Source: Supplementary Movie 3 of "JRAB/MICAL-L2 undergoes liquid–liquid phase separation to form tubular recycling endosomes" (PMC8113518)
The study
The authors ask how JRAB/MICAL-L2, which binds the small GTPases Rab8A and Rab13, takes part in shaping recycling endosomes. JRAB has CH and LIM domains towards its N terminus, a coiled-coil domain towards its C terminus, and a long middle region between them. Part of the work looks at the shape of purified protein molecules.

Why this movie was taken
It films JRAB∆CT, a C-terminal truncation mutant, for comparison with another mutant (JRAB∆CC) shown in a separate movie. There are no cells: the His6-tagged mouse protein was purified from HEK293 cells and anchored by its N-terminal tag to Ni2+-coated mica, in buffer at room temperature. It is imaged by high-speed atomic force microscopy in tapping mode. There is no fluorescent marker; the false colour is taken to show height, brighter being taller (no colour scale is given). Single panel, 10 frames per second, printed clock from 0 to 14.5 s. Scale bar 50 nm.

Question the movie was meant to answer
What shape does a single JRAB∆CT molecule have in solution, and how, if at all, do its parts change over time?

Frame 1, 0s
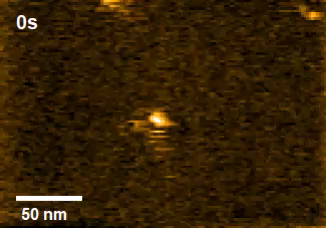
The system is one JRAB∆CT molecule, held to mica by its N-terminal His tag while the rest is free to move in buffer. In cells, JRAB/MICAL-L2 is an effector of Rab8A and Rab13. In earlier work the first zinc finger of its LIM domain binds its C-terminal coiled coil, a closed state that Rab13 opens by competing for the C terminus. ∆CT lacks only the last part (residues 913–1009), keeps the coiled coil, and behaves as constitutively closed (PMC6728388). The CH and LIM domains and the coiled coil should therefore gather into a compact, tall part, with the disordered middle, roughly 560 residues, probably a low, fluctuating loop pinned at both ends. The experiment asks how far that closed shape holds under thermal motion alone.

At 0 s the molecule has one compact, tall globule about 15 nm across (tip width inflates this), with a low, faint extension reaching some 20 nm to one side, a candidate flexible chain. On another side, a second mass appears only as broken scan lines, so it probably shifted between successive passes of the tip, though unstable tip contact could also produce this. A single frame cannot show whether it is a second domain on a tether or the same globule moving. Which parts of the protein make up the globule is likewise unresolved.

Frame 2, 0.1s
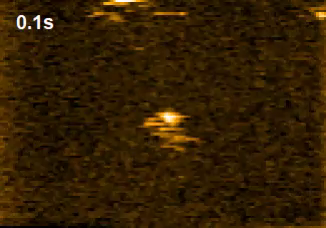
The anchored JRAB∆CT molecule keeps one compact, tall part while the rest rearranges within a tenth of a second, as expected if a folded unit carries a flexible portion driven by thermal motion. The tall globule appears about 9 nm away from its earlier place, but neighbouring molecules at the field edge shift by a similar amount the same way, so most of this is probably drift of the scan rather than protein movement.

Relative to the globule, the low extension has lost its faint outer reach and now shows as shorter, taller broken lines beside it, perhaps because the chain has drawn in or part of another domain crossed there. The second mass is again broken up, now fanned obliquely up to about 25 nm from the globule. Its recurrence on that side slightly favours a mobile tethered part over a one-off tip disturbance, but no separate domain or linker is resolved yet.

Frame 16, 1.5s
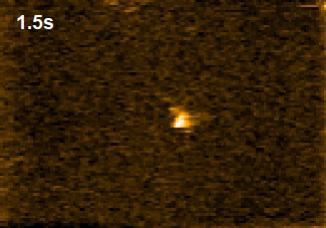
The JRAB∆CT molecule keeps rearranging on a timescale of tenths of a second, alternating between spread and compact shapes without settling, as expected for a flexible protein driven by thermal motion. At 0.3 s the broken second mass resolves into a continuous, lower tail running from the tall globule. The tail fragments again, the molecule spreads on several sides at 0.8 s, and an arc of faint lines lies beside the globule at 1 s. By 1.3 s low material appears on the opposite side, and at 1.5 s the molecule is compact, with one short, low projection and no separate second mass.

The continuous tail strengthens the case for a mobile, attached part over tip instability. It probably includes the disordered middle region, though another folded domain is possible.

Edge neighbours drift out of the field while the tall part ends slightly the other way, so drift alone does not explain its position. Either the globule moved about its anchor, or a different part is now tallest.

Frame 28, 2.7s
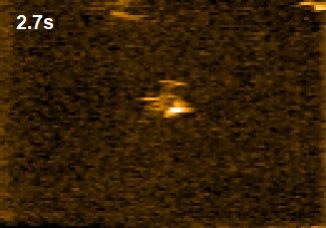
JRAB∆CT keeps cycling between compact and spread forms while staying anchored, so the compact shape at 1.5 s was one passing state. At 1.7 s low, broken material trails from one side of the tall part. By 2.1 s most of it is drawn in, and it then fans out again, reaching roughly one globule width to the opposite side by 2.7 s, in two broken strands. A flexible chain swinging about a folded part would do this through thermal motion alone, and fast enough to move between scan lines.

The tall part is less constant than it first seemed. At 1.9 s the molecule is lower and elongated without a bright peak, and the peak is back by 2.1 s. Such quick recovery argues against unfolding; probably folded domains reoriented or stopped stacking, although a brief change in tip contact could also lower the height.

No second globule of comparable height is resolved, which modestly favours low, disordered chain over another large folded domain.

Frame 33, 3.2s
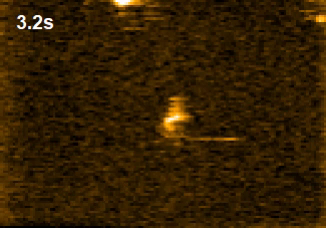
JRAB∆CT swings its low, flexible portion from one side of the tall part to the other, with brief compact states between. The chain draws in by 2.8 s, fans out again as a branched, more continuous strand at 2.9 s, leaves only a short fringe at 3 s, and trails off the opposite side at 3.1 s. Such rapid, reversible changes of direction fit thermal motion of a disordered chain.

The tall part stays nearly in place through these swings, so it probably lies near the N-terminal anchor and may contain the CH or LIM domains. At 3.2 s it is elongated, with only a narrow peak and intermediate-height material on both sides, recalling the low form at 1.9 s. Folded domains may have spread from a stacked arrangement. Neighbours move the same way at this step, so its displacement is largely drift.

The long streak occupies essentially one scan line, so it could be a chain caught or dragged by the tip and does not establish the chain's length.

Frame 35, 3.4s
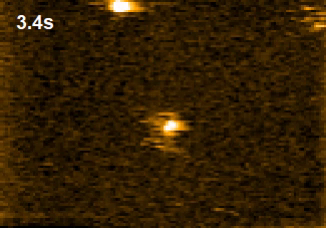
JRAB∆CT regathers its tall part within about 0.2 s, passing from the spread form back to a compact globule with low chain around it. The narrow peak of 3.2 s thickens by 3.3 s and is a compact, tall globule at 3.4 s. This repeats the recovery between 1.9 and 2.1 s, so the low form looks like a recurrent, reversible state. That fits folded parts, perhaps CH and the LIM domain with its bound coiled coil, shifting apart slightly and coming together again better than unfolding, although tip contact could still contribute and the individual domains are not resolved.

The chain has meanwhile changed sides. The long streak is gone by 3.3 s, when broken strands reach out on the opposite side. At 3.4 s, low material fringes that side, curving above and below the globule. The streak's disappearance within one frame supports a chain briefly caught by the tip rather than a stable extended arm. The globule's small shift matches its neighbours, so it is mostly drift.

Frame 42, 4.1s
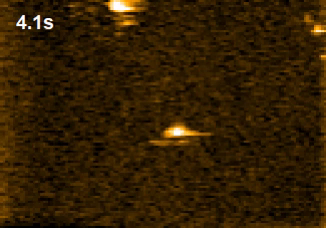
JRAB∆CT goes through its low, spread form a third time and recovers, while its flexible portion moves from a broad fan to a closely gathered state. At 3.5 s low chain reaches away from the tall part in two directions, and by 3.6 s most of it has drawn in. At 3.8 s the tall part has thinned to a narrow peak within a broad, low spread. It stays thin at 3.9 s with a strand to one side, thickens at 4 s and is a compact globule again at 4.1 s, with a tapering projection and a thin line beside it.

This recurrence favours reversible parting of folded domains over unfolding, but the peak is stretched along the scan lines, so tip drag may contribute. The neighbour at the top edge also gains and loses low, broken material, so the flexibility is probably not peculiar to this molecule, if it is the same protein. That neighbour barely moves while the globule shifts by part of its width, suggesting some real movement about the anchor, or a different part now being tallest.

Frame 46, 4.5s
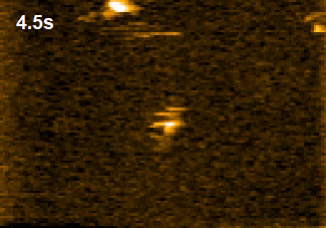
JRAB∆CT again throws out and retrieves its flexible portion, then ends with its tall part loosened. At 4.2 s a broken strand reaches obliquely from the compact globule. At 4.3 s it points the same way and ends in a small knob of intermediate height, about one globule width out, with a thin, low link back. Keeping one direction over two frames makes a real tethered element more likely than tip noise. The knob could be a small folded domain or a locally coiled stretch of chain; its absence as a distinct body by 4.4 s leaves this open.

At 4.4 s the strand is drawn in and the tall peak thins. By 4.5 s only a small peak remains, with strands on one side and faint material on the other, probably another turn into the spread form. That peak lies a few nanometres from the earlier one while the top neighbour hardly moves, so the molecule itself has probably rearranged about its anchor.

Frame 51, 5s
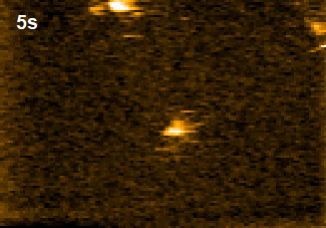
JRAB∆CT leaves the loosened form of 4.5 s within about 0.1 s, packs into its most compact shape of this interval, then lets its flexible portion out again. At 4.6 s the tall part is back, with lower material stacked on one side; its abrupt edge between scan lines suggests it moved during the scan. At 4.7 s that material forms a partly separate lobe of intermediate height beside the tall peak, and by 4.8 s only one smooth globule remains. The lobe is suggestive of a second folded domain parting and rejoining, but a coiled stretch of chain would look similar.

The missing chain at 4.8 s could be packed against the globule, or moving too fast or too far above the mica for the tip to register. It fans out faintly on several sides at 4.9 s and is a shorter fringe with an intermediate shoulder at 5 s. The tall part stays nearly in place from 4.6 s, consistent with a position near the anchor.

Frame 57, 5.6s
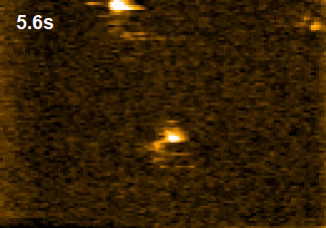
JRAB∆CT briefly shows two bodies of nearly equal height, then packs together, loosens and repacks, all within half a second. At 5.1 s its tall part is flattened, with low strands on one side. At 5.2 s it divides into two touching lobes with peaks about 10 nm apart, which merge into one wedge by 5.3 s and a compact globule by 5.4 s. This is the clearest sign so far that the tall part contains two folded units, perhaps CH and the LIM domain with its bound coiled coil, and it revises my 2.7 s remark that no second globule of comparable height was resolved. The lobes stay close, so this is not the protein opening out. One unit moving during the scan could still have been recorded twice.

At 5.5 s the peak drops and strands fan to one side; by 5.6 s the peak has returned, with a tapered, intermediate-height link on that same side and broken chain beyond. The quick recovery again favours domain reorientation over unfolding, with the disordered chain fluctuating around it.

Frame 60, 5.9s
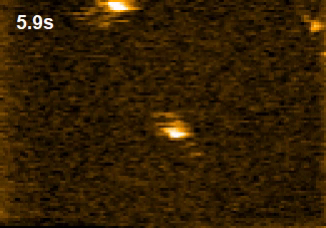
JRAB∆CT holds its tall part together for these 0.3 s while its flexible portion sweeps around it, so chain motion here does not require the folded part to loosen. The tapered link of 5.6 s is gone at 5.7 s, when strands reach mainly toward the neighbouring molecule at the top edge. At 5.8 s they fan out on both sides of that direction, with a detached line about one globule width away. By 5.9 s most of the chain has gathered against the globule on the neighbour's side, leaving faint fragments on the opposite side.

The link's failure to persist favours a passing coil of disordered chain over a stable folded domain. The peak changes outline, with a thin spike at 5.7 s that probably reflects tip drag, but two lobes do not reappear.

The tall part and neighbours stay nearly in place, so drift is small and the tall part probably lies near the anchor. The top neighbour's strands also change sides, again suggesting shared flexibility if it is the same protein.

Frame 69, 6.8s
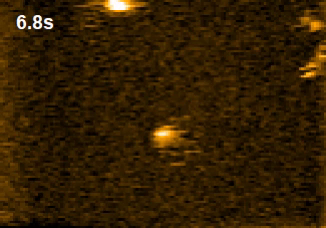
JRAB∆CT keeps its tall part largely intact while the flexible portion changes sides, and the molecule ends lower and looser. At 6 s strands extend to both sides; by 6.2 s the peak has thinned, with a low arc curling around it, and at 6.4 s it is a compact globule again. At 6.5 and 6.6 s chain fans toward the top neighbour, at first as an almost closed loop. This persistence over two frames suggests the chain sometimes moves slowly enough to be traced, perhaps through brief contact with mica. By 6.8 s the peak is lower and strands lie mostly on the opposite side, probably another loosening of the folded domains.

Between 6.2 and 6.8 s the tall part moves about half a globule width while the top neighbour stays put, so drift cannot explain it. This qualifies my 5.9 s remark: the tall part may lie near the anchor but can pivot about it, or a different domain is now highest.

Broken material also appears at the side edge, probably a flexible part of another molecule swinging into view.

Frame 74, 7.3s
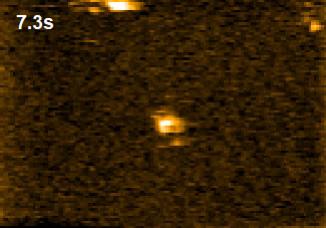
JRAB∆CT regains the height of its tall part quickly but changes its outline at almost every step, while the flexible portion passes from one side to the other. At 6.9 s the tall part is still low, a rounded mass with only a thin spike on it. By 7 s it is a short block at its usual height, so the loosening seen at 6.8 s lasts about 0.2 s. It is a flattened wedge at 7.1 s and thins again, slightly lower, at 7.2 s. Folded domains lying side by side rather than stacked could give the wedge, though the stretching along scan lines leaves tip drag possible. Chain hooks away from the top neighbour at 7 s, then strands extend toward it at 7.1 and 7.2 s.

At 7.3 s the peak broadens and regathers with an intermediate-height arc around a small dip, either a second folded unit beside the first or coiled chain. The peak moves slightly toward a stationary neighbour, again suggesting pivoting or a different tallest domain.

The top neighbour puts out an intermediate-height knob at 7 and 7.1 s and loses it by 7.2 s, resembling this molecule's knob at 4.3 s. The extra side-edge material disappears by 7 s, consistent with a mobile part swinging out of view.

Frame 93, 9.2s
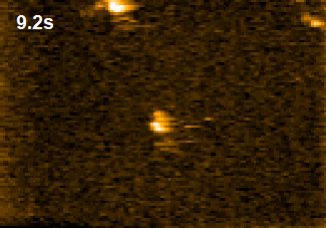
JRAB∆CT loosens and regathers once more, then its tall part and flexible portion trade sides. At 7.6 s the molecule is low and spread, with two thin peaks, and by 7.9 s it is a compact wedge with faint chain on one side. A low strand curves beneath a flattened peak at 8.2 s, and a hooked arm reaches out at 8.6 s. At 8.9 s the tall part is drawn out along the scan lines, so tip drag may contribute.

By 9.2 s the peak has moved more than half a globule width toward the side where chain had mostly lain, and broken strands now extend the opposite way. The top neighbour stays put, so this is not drift. The molecule may have swung about its N-terminal anchor, or a different folded unit may now be tallest, which further weakens my suggestion that the tall part sits at the anchor. An intermediate-height lobe beside the peak fits two folded units, though coiled chain remains possible.

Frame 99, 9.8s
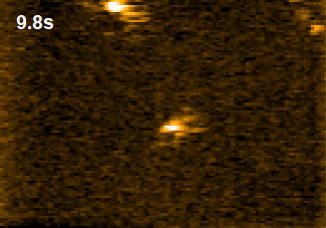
JRAB∆CT packs together, releases a lobe of intermediate height and loosens again, with its tall part partly reversing the swing seen at 9.2 s. The two-lobed form closes into a compact globule by 9.3 s, which lasts to 9.5 s while chain fluctuates mainly on the side away from the top neighbour. At 9.6 s a distinct lobe sits there, nearly separated from the globule; at 9.7 s it becomes a lower arc still joined to it. The lobe could be a second folded unit parting, but its change of shape within 0.1 s fits coiled chain equally well.

Also at 9.7 s, the peak jumps about a third of a globule width while chain fans out behind it; by 9.8 s the peak is flat and strands lie mostly ahead of it. The top neighbour stays put, so this back-and-forth favours swinging about a fixed anchor, or alternating tallest domains, over drift. The isolated speck at 9.2 and 9.3 s has no visible link, so it may be a chain end or loose material.

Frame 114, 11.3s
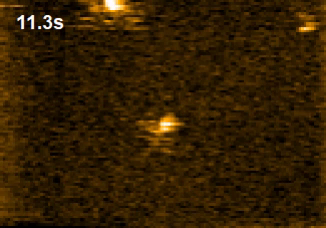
JRAB∆CT goes from one of its most compact shapes to its widest spread within about 0.6 s, while its tall part stays nearly in place. At 10 s a hooked arm of intermediate height curves from the globule toward the top neighbour, with faint strands beside it. By 10.3 s the arm is drawn in, leaving a flattened wedge whose thin tail along the scan lines may be tip drag. A lobe returns on the neighbour's side at 10.6 s, and at 10.7 s the tall part itself is loosened into two thin, unequal peaks. Chain trails obliquely the other way at 10.8 s and fans out on both sides at 10.9 s, the largest area the molecule has covered so far. A disordered loop billowing around a persistent core would do this.

At 11 s the chain is largely drawn in and the tall part shows two peaks side by side, about 10 nm apart. Because they share scan lines, recorded almost together, one slowly moving unit imaged twice is less likely. This strengthens the case for two folded units, perhaps CH and the LIM domain with its bound coiled coil, though tip-protein contact could still split the signal. By 11.3 s they are a single small peak, with chain again on the side away from the top neighbour.

The side-edge molecule shifts further into view while the top neighbour barely moves, so it too probably pivots or rearranges about its anchor.

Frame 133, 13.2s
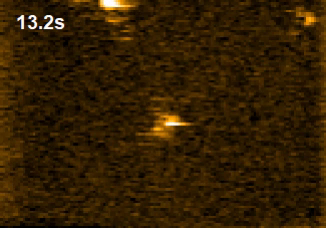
JRAB∆CT holds a two-part shape more consistently than before, while its flexible chain moves independently. An intermediate-height lobe sits obliquely beside the tall peak, away from the top neighbour, at 11.5 s, again at 11.8 s, and in most frames from 12.2 to 13.2 s. It is most distinct at 12.4 and 12.6 s, when it nearly matches the peak in height and lies about 10 nm from it, the same spacing as the paired peaks at 5.2 and 11 s. It is hard to see at 12.3 s and shrinks at 13 s, when similar material lies on the neighbour's side, so it separates and rejoins or moves rather than staying fixed. The recurring place and spacing favour a second folded unit on a short link over a passing coil of chain. A misshapen tip is less likely, since the side-edge molecule shows no lobe on that side.

The tall part is also lower and smaller in most of these frames than before 11 s, although the neighbours keep their height. Folded units lying beside each other rather than stacked would explain both changes.

Chain lies in broken layers away from the top neighbour at 11.6 s, fans toward it at 11.9 s and points toward it as an arm at 12.4 s, so its movements need not carry the lobe along. The isolated one-line streak at 12.6 s is probably material caught by the tip, not an extended arm.

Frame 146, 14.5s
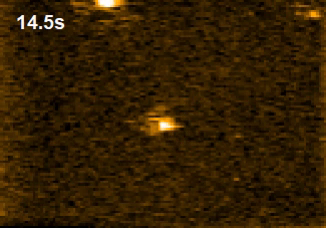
JRAB∆CT keeps returning to the two-part shape of the last second while its flexible chain moves separately. The tall part draws the lobe in to form a compact wedge at 13.6 s. An intermediate-height lobe then juts out obliquely at 13.8 s, on the same side as before, and is most distinct at 14.3 s, about 10 nm from the peak. By 14.5 s it is a lower shoulder. Repeated parting and return to one side strengthens the case for a second folded unit on a short link, though coiled chain is not excluded.

At 14.2 s the peak drops to almost the lowest level of the movie, with strands spread toward the top neighbour, and it regains its height at 14.3 s. The chain spreads toward that neighbour from 14.1 to 14.3 s, then mostly draws in. It lies apart from the lobe, so the two are probably different parts of the protein. The peak's small final shift cannot be separated from drift.

Over 14.5 s the molecule never settles into one shape, yet it never splits into two widely separated bodies: a compact part, probably of two units, repeatedly loosens and regathers beside a mobile, probably disordered chain. That fits a closed molecule whose LIM domain still holds the coiled coil, as biochemistry indicates for JRAB∆CT (PMC6728388), with looseness inside the closed state. The movie does not show that contact directly.

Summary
Single JRAB∆CT molecules, anchored to mica by an N-terminal tag, change shape continually in buffer, powered by thermal motion with possible disturbance from the tip. JRAB∆CT lacks only residues 913–1009; it keeps the coiled coil that binds the LIM domain and is constitutively closed in biochemical tests (PMC6728388). The filmed molecule fits this: a compact, tall part persists, carrying a low, mobile portion, probably the disordered middle region looped between LIM and coiled coil. That portion forms a tail at 0.3 s, changes sides between 2.9 and 3.1 s, vanishes at 4.8 s and spreads most widely at 10.9 s. Its direction is almost unrelated from one frame to the next, so it largely rearranges within 0.1 s.

The tall part also loosens and regathers. It is low or spread at 1.9, 3.2, 3.8, 4.5, 6.8–6.9, 7.6 and 14.2 s, mostly recovering within 0.1 to 0.3 s. Paired peaks about 10 nm apart appear at 5.2 and 11 s. From about 11 s the tall part is usually lower, and a lobe at similar spacing recurs on one side, best seen at 12.4, 12.6 and 14.3 s. Such fast recovery fits domain rearrangement better than repeated unfolding.

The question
JRAB∆CT is compact but not rigid. The frames at 0.3, 2.9, 4.8 and 10.9 s show the chain best, and those at 5.2, 11 and 12.4 s the two probable units. In the companion movie of JRAB∆CC, which lacks the coiled coil and is the open form, the molecule often stretches into two bodies joined by thin chain. The typical full span is about 37 nm for ∆CT and 54 nm for ∆CC. The two tallest peaks lie over 25 nm apart in about 1% of ∆CT frames, against about 40% of ∆CC frames up to 8.4 s. The two mutants are nearly equal in length, so the difference fits the coiled coil holding the closed form together.

The movie cannot assign parts to CH, LIM, coiled coil or middle region, or give a reliable chain length; the streak at 3.2 s is probably tip-related. One central molecule per mutant, with different display contrast and no intact JRAB, limits the comparison.

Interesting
1. The closed form seems loose inside: two units part by about 10 nm and rejoin without opening out. CH may move against the LIM–coiled-coil unit, or that contact may itself slip. Confidence is moderate to low. Deleting CH should remove the second lobe in the first case. Deleting the first LIM zinc finger from ∆CT should let the ends separate as in ∆CC. Varying tapping force would check for tip effects.

2. The flexible portion probably behaves as a loop. A free chain of about 560 disordered residues would have ends roughly 30 nm apart by published high-speed AFM scaling (PMC9776203), yet peaks here rarely separate that far. The almost closed loop at 6.5 s fits, but confidence is moderate to low because fast or raised chain is missed. Marking both ends of the middle region, or single-molecule FRET in solution, would test it.

3. The peak moves relative to the top neighbour (6.2 to 6.8 s; at 9.2 s), and the tall part is lower after 11 s although the neighbours keep their height. The molecule may pivot about its anchor, or its units may settle side by side on the mica. Confidence is moderate for real motion, low for its cause. Moving the His tag to the other end and filming more molecules for longer would help.

